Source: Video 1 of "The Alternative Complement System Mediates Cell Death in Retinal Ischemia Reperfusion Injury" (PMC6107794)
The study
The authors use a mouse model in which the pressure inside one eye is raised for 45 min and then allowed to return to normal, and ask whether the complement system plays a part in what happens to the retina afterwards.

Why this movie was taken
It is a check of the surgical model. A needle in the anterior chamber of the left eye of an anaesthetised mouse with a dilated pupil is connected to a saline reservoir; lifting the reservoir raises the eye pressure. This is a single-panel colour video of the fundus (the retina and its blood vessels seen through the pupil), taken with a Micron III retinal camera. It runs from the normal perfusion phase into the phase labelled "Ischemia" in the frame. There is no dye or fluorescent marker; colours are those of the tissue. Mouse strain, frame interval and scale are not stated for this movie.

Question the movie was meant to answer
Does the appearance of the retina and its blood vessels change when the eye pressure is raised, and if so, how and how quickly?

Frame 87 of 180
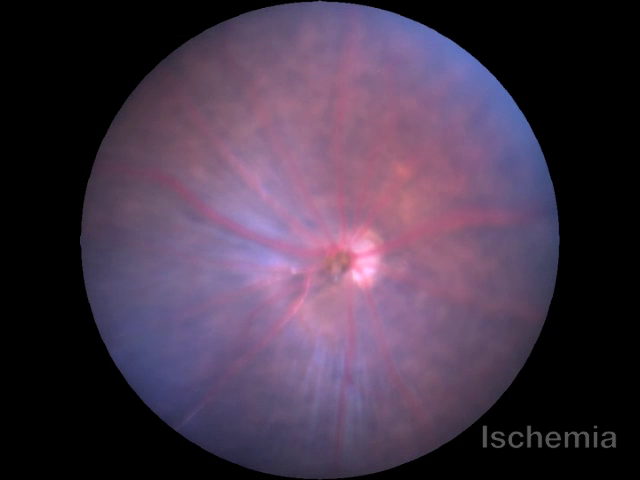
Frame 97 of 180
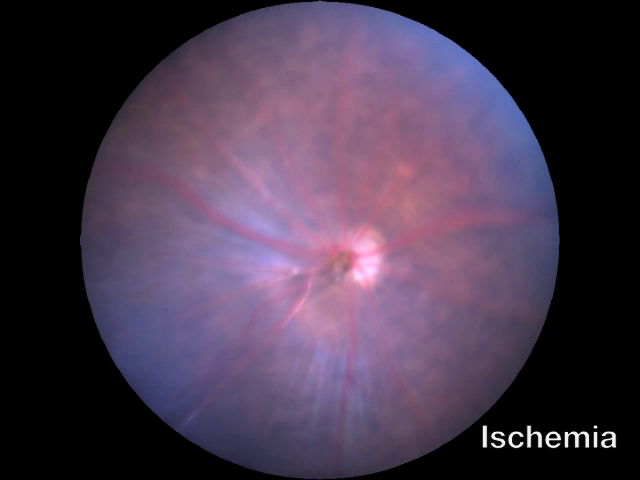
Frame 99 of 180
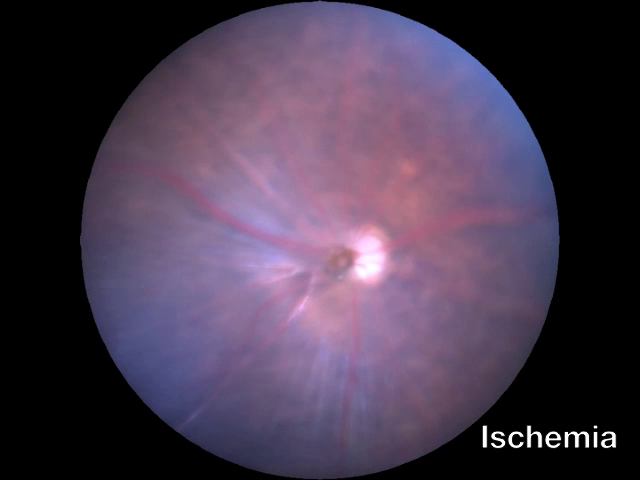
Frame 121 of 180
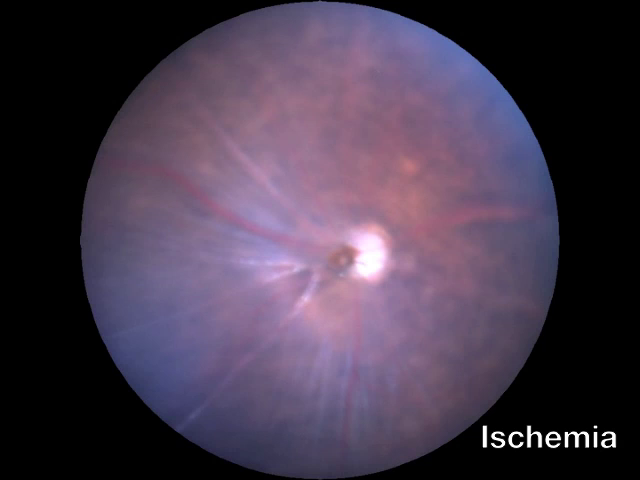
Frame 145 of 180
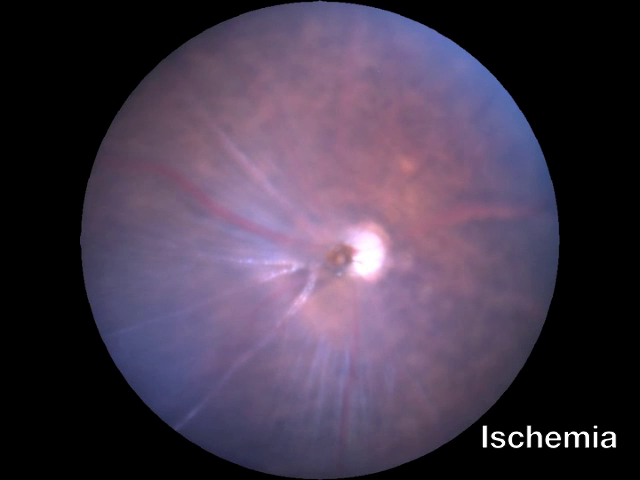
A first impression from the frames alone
Arterial branches empty before the veins, the reverse of the simple compression order. Seen: between 97 and 99 the finer branches fade sharply and the disc whitens, while both broad trunks stay filled; the trunks lose blood only afterwards, over tens of frames. Established: retinal veins have the lowest pressure in the bed and are expected to be compressed first, at their exit. Inference: pressure rose fast enough to shut arterial inflow almost at once, perhaps at or behind the nerve head, and arterial blood ran on into capillaries and veins while venous blood stayed behind narrowed exits. The artery and vein assignment comes from the notes' companion angiogram and from calibre, not from flow seen here.

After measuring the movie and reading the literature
Retinal arteries pale abruptly, before the veins
During one pressure rise in one mouse eye, all eight traced retinal arteries lost a quarter to two-thirds of their red contrast within about two distinct images, while all six traced veins, thick or thin, kept at least 85% of theirs and faded slowly afterwards.

Two limits come first. This is one pressure rise in one eye, and the only other rise, filmed with dye in Video 2, does not show the order: there arteries and veins narrow together. No flow, eye-pressure or blood-pressure trace exists for the movie, so the cause cannot be tested.

Within the colour movie the observation holds. Vessel classes come from the refilling movies, which show the same vessel pattern. In Video 3 at f96, 8 of 8 arteries had regained 0.64-1.13 of final contrast and 6 of 6 veins only 0.00-0.48. Dye in Video 4 agrees for all arteries and four veins; the two trunks cannot be timed there because their dye dims, although their margins fill late.

Over the two image steps from f96 to f100, mean artery contrast falls from 1.00 to 0.88 to 0.54; veins go from 0.98 to 1.00 to 0.93. At f100-104 the eight arteries span 0.36-0.74 and the six veins 0.85-1.04. The disc whitens in the same step. Thin veins behave like thick ones, so class and not calibre sets the order. Breathing phase runs on across the event, so a cut is unlikely.

Some measurements pull the other way. Traces between vessels also lose about a quarter of their small contrast, so part of the loss is general. The upper-right artery pales mainly near the disc, and one vein quarter drops to 0.68. By f160-180 the classes overlap, and green alone is too weak in arteries to confirm the result. Early in Video 3 veins are as pale as arteries, so venous retention is temporary.

The simplest account is that inflow fails once eye pressure passes what arteries can hold open; arteries narrow and lose red cells, while veins stay filled behind a narrowed outlet. The right vein does fade first near the disc, and the paper's mean pressure is 90 mmHg. Continued slow flow through narrowed arteries fits nearly as well, because dye remains in them in Video 2. Neither account reverses the expected order: a pinched outlet predicts filled veins upstream. A near-instant pressure rise is not shown either, since slow brightening precedes the step.

The paper reports constriction and whitening without separating vessel classes. The nearest paper opened describes central artery occlusion near 98 mmHg and its recovery. What is left as new is an onset order by vessel class, from one event. Recording red-cell flow, eye pressure and blood pressure together in several eyes would test it.

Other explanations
1. Arteries narrow and carry fewer red cells while slow flow continues; no full shut-off. Fits Video 2 and the paper's "slowing of blood flow". Not excluded; 20%.
2. Calibre: thin vessels fade first. Against: 3 of 3 thin veins spared, though the contrast floor weakens them. 3%.
3. Cut, refocus, exposure or disc glare. Between-vessel traces do lose about a quarter, so it may add to the loss, but the split by class, continuing breathing phase and gradual drift argue against it as the cause. 5%.
4. Colour change by oxygen loss. Too abrupt for the artery step; white streaks replace the lower-left artery. May add to the slow fading of veins, which this ratio cannot separate. 5%.
5. Active arterial constriction. Expected to be slower; frame interval unstated, so not strictly testable. 5%.

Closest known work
Nearest opened: PMC7536233 (passages): monkeys at 98-99 mmHg, central retinal artery temporarily occluded, then flow returning in large arterioles and venules before capillaries. Same: inflow failure at similar pressure. Differs: recovery by OCT angiography, not onset. Left as new: the onset order by vessel class in a mouse, from one event.
PMC6107794 (source, opened): same movie, constriction and whitening, no order.
PMC5839563 (opened, passages): rat stepwise pressure, Doppler OCT; flow falls, small vessels vanish at 30 mmHg, arterial flow reverses with the pulse at 70 mmHg; no emptying order found in the passages.
PMC7326607 (opened, passages): human artery and vein flow under a suction cup; no closure in the passages.
PMC3281054 (opened, passages): rat perfusion pressure, tissue flow; no vessel classes.
PMC11631608 (opened, passages): capillary flow model; not about order.
PMC13715903 (abstract opening only): choroidal veins as collapsible outlets.
Searches cover open papers by title and abstract; older ophthalmodynamometry work could not be checked.

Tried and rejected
Splice or exposure jump (breathing phase about 11 frames on both sides, gradual drift). Calibre. Green-only contrast: artery ratios erratic, below 0 and above 1; not an independent confirmation. Between-vessel null: also falls by about a quarter. Video 2 as repeat: at f100 artery widths 0.80-0.91, veins 0.78-0.89; dye peak rises as haze falls, so not usable as volume. Video 4 rise times for the two trunks invalid, since their dye falls. Background green/red timeline returned nan and is not used. First registration run failed on a software argument.

